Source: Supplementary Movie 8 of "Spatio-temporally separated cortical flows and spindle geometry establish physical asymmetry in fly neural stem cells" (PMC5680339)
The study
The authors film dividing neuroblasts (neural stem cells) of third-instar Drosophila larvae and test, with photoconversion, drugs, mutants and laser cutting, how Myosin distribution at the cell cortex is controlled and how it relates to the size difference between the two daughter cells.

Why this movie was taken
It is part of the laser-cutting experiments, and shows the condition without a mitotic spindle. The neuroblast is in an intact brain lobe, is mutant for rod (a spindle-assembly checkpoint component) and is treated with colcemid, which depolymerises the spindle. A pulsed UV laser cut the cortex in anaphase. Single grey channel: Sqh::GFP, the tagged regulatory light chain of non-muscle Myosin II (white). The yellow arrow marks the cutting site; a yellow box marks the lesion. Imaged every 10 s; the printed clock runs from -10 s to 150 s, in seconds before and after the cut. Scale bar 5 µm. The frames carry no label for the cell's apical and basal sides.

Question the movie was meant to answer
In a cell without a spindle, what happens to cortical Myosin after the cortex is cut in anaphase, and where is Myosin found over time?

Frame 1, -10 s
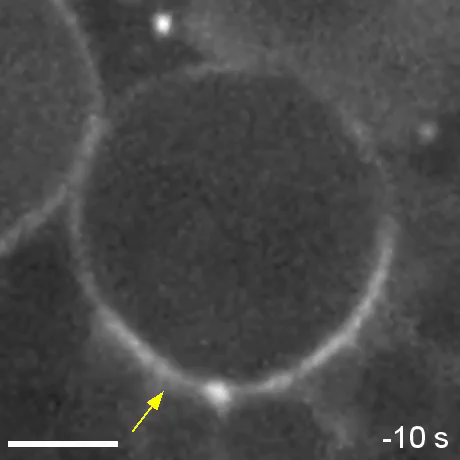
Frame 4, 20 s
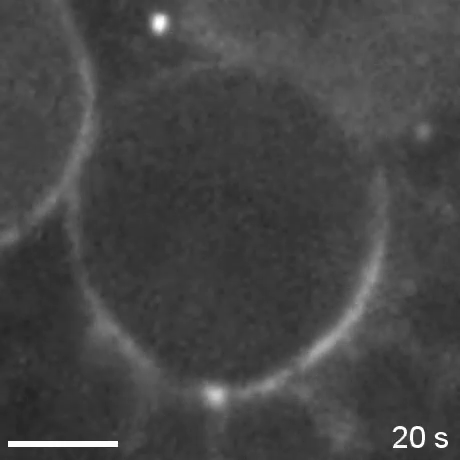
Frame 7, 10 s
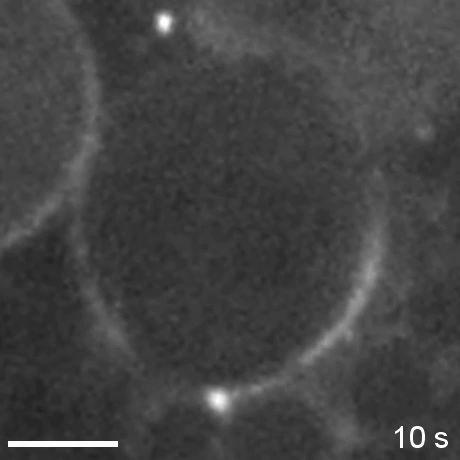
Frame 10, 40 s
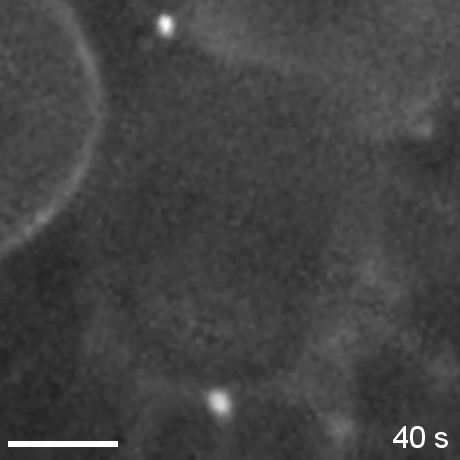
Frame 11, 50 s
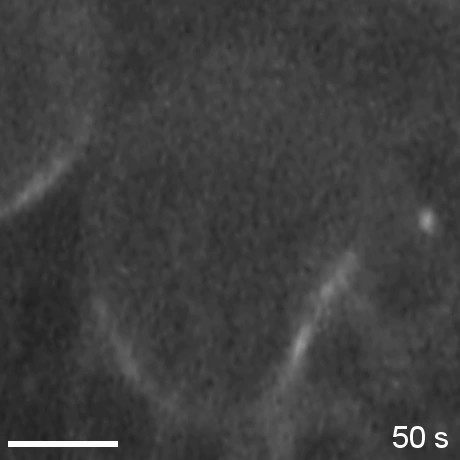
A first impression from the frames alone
First cut leaves a local gap, but after the second the whole crescent disappears. Seen: after the first lesion (frames 2-5) a gap persists for 30 s, yet both crescent arms remain. The clock then restarts with a second lesion about 1 µm further along the wounded arm, and within 20-30 s both arms fade, including intact cortex far from the cut. Inference: the cortex may need a threshold amount of damage before it releases Myosin as a unit, through tension loss, calcium entry or RhoA/actin changes. Alternatively, the cell may have reached a later anaphase state in which Myosin release was already due. The background does not mention the repeat cut, so the response cannot be assigned to a single cut.

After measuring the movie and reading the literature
First laser cut local, second empties the cortex
In one dividing fly stem cell without a spindle, a first small laser cut removed Myosin mainly near the wound and a second cut beside it was followed within half a minute by loss from the whole cell edge in the imaged plane; a second movie shows that one marked cut can be enough, so the first cut was probably just too weak.

What could not be tested comes first: there are no graded cuts, no bleach-only control, no matched uncut cell and no calcium or actin marker. This is one cell in one focal plane, so the cause stays open.

Before a fly neuroblast divides, Myosin lies along its edge. The authors cut that edge with a laser so that Myosin falls off, then ask where it returns. The first reader noticed that this spindle-less cell was marked as cut twice, and that the edge emptied only after the second cut.

The pixels bear this out in 1 of 1 cell. Thirty seconds after the first cut the far arm is unchanged (1.02 of its start, range 0.97-1.07 within the cell). Forty seconds after the second it is at 0.28 of its level at that cut, and cytoplasm relative to the neighbour has risen about 13%. The neighbour's cortex stays bright and sharp. The jump in field comes later, at frame 11.

Several measurements go against a tidy story. The first cut was not purely local: the wounded arm lost about 30% and one uncut arc near the bottom lost 23%. Absolute cytoplasm hardly ends above its start, and the basal cytoplasm ends below it. I cannot show that the second lesion was larger: the boxes are similar and gap width depends on the threshold.

A damage threshold is therefore only weakly supported. In Movie 7, wild type, one marked lesion sufficed: the far arm fell from 79 to 13 in 30 s. The simplest account is a weak or misplaced first shot followed by an ordinary effective one. Summed damage cannot be excluded. A scheduled release is unlikely: in uncut rod, colcemid cells (n = 13) basal clearing begins about 173 s after apical depletion, and Movie 7's crescent was flat for 90 s before its cut.

The source paper reports whole-cortex loss 'within ~40 s' but its legend names a single pulse. Fig 6c seems to pair an intact panel from before cut 1 with later panels timed from cut 2 (by eye).

Related responses are in print: a calcium-threshold, cell-wide loss of cortical actin after puncture, and wound-size-dependent Myosin loss in dividing Dictyostelium. What is left as new is one failed cut in one cell.

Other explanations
1. Two weak wounds add up to cross a real threshold: about 0.15. For: cut 2 hits an already weakened arm. Against: one lesion suffices in Movie 7. Not separable in one cell.
2. Cell-cycle timing, release already due: about 0.07. For: apical signal was still falling over frames 1-7 (32 to 21). Against: in uncut rod + colcemid cells (n = 13) basal clearing starts about 173 s after apical depletion, and in the plotted cell basal Myosin first rises; here both arms fade in place. In Movie 7 the crescent is flat for 90 s before its cut (far 62-67). No uncut cell filmed in the same way was available.
3. Delayed response to cut 1: about 0.05. The interval between frames 5 and 6 is unknown; Movie 7 already falls by 10-20 s.
4. Bleaching or defocus: about 0.03. Neighbour cortex brightness and sharpness hold, but only one plane is shown.
Mechanism (calcium, tension, Rho/actin): untested. No clear recoil after cut 1 (by eye).

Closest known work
Nearest: PMC5680339 (source, opened): same whole-cortex Myosin loss after a cut. Left as new: only that a first cut in one cell failed to trigger it.
PMC5140269 (opened): laser ablation or AFM puncture gives reversible cell-wide loss of cortical actin; needs a calcium threshold, robust above 50 nN. Differs: mammalian cells, actin, mitosis not tested in the passages read.
PMC8156316 (opened): wounded furrow in dividing Dictyostelium loses Myosin II in a spreading, calcium- and calmodulin-dependent spot. Differs: spreads from the wound.
PMC9895069 (opened): larger wounds (1 vs 0.5 µm) give larger Myosin responses in dividing Dictyostelium, including two successive wounds. Differs: measured at the wound site, no whole-cell loss in the passages read.
PMC5673306 (opened): cutting the cortex in dividing human cells gives local recoil and usually repair.
PMC10918254 (opened): Xenopus wounds, not a match.

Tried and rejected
Bleaching, defocus and field jump for frames 1-10: rejected. Two cuts always being necessary: rejected by Movie 7, although the plane or field also changes at its cut (correlation 0.45), so only frames 11-17 were compared. Claim from my first draft that the second gap was 3.5 µm against 2 µm: withdrawn as a firm number, because it depends on threshold and masking. Gap values at frames 2 and 6 in a check were contaminated by the yellow box and redone with it masked. Pixel matching of Fig 6c to the movie was not possible (figure not on disk).

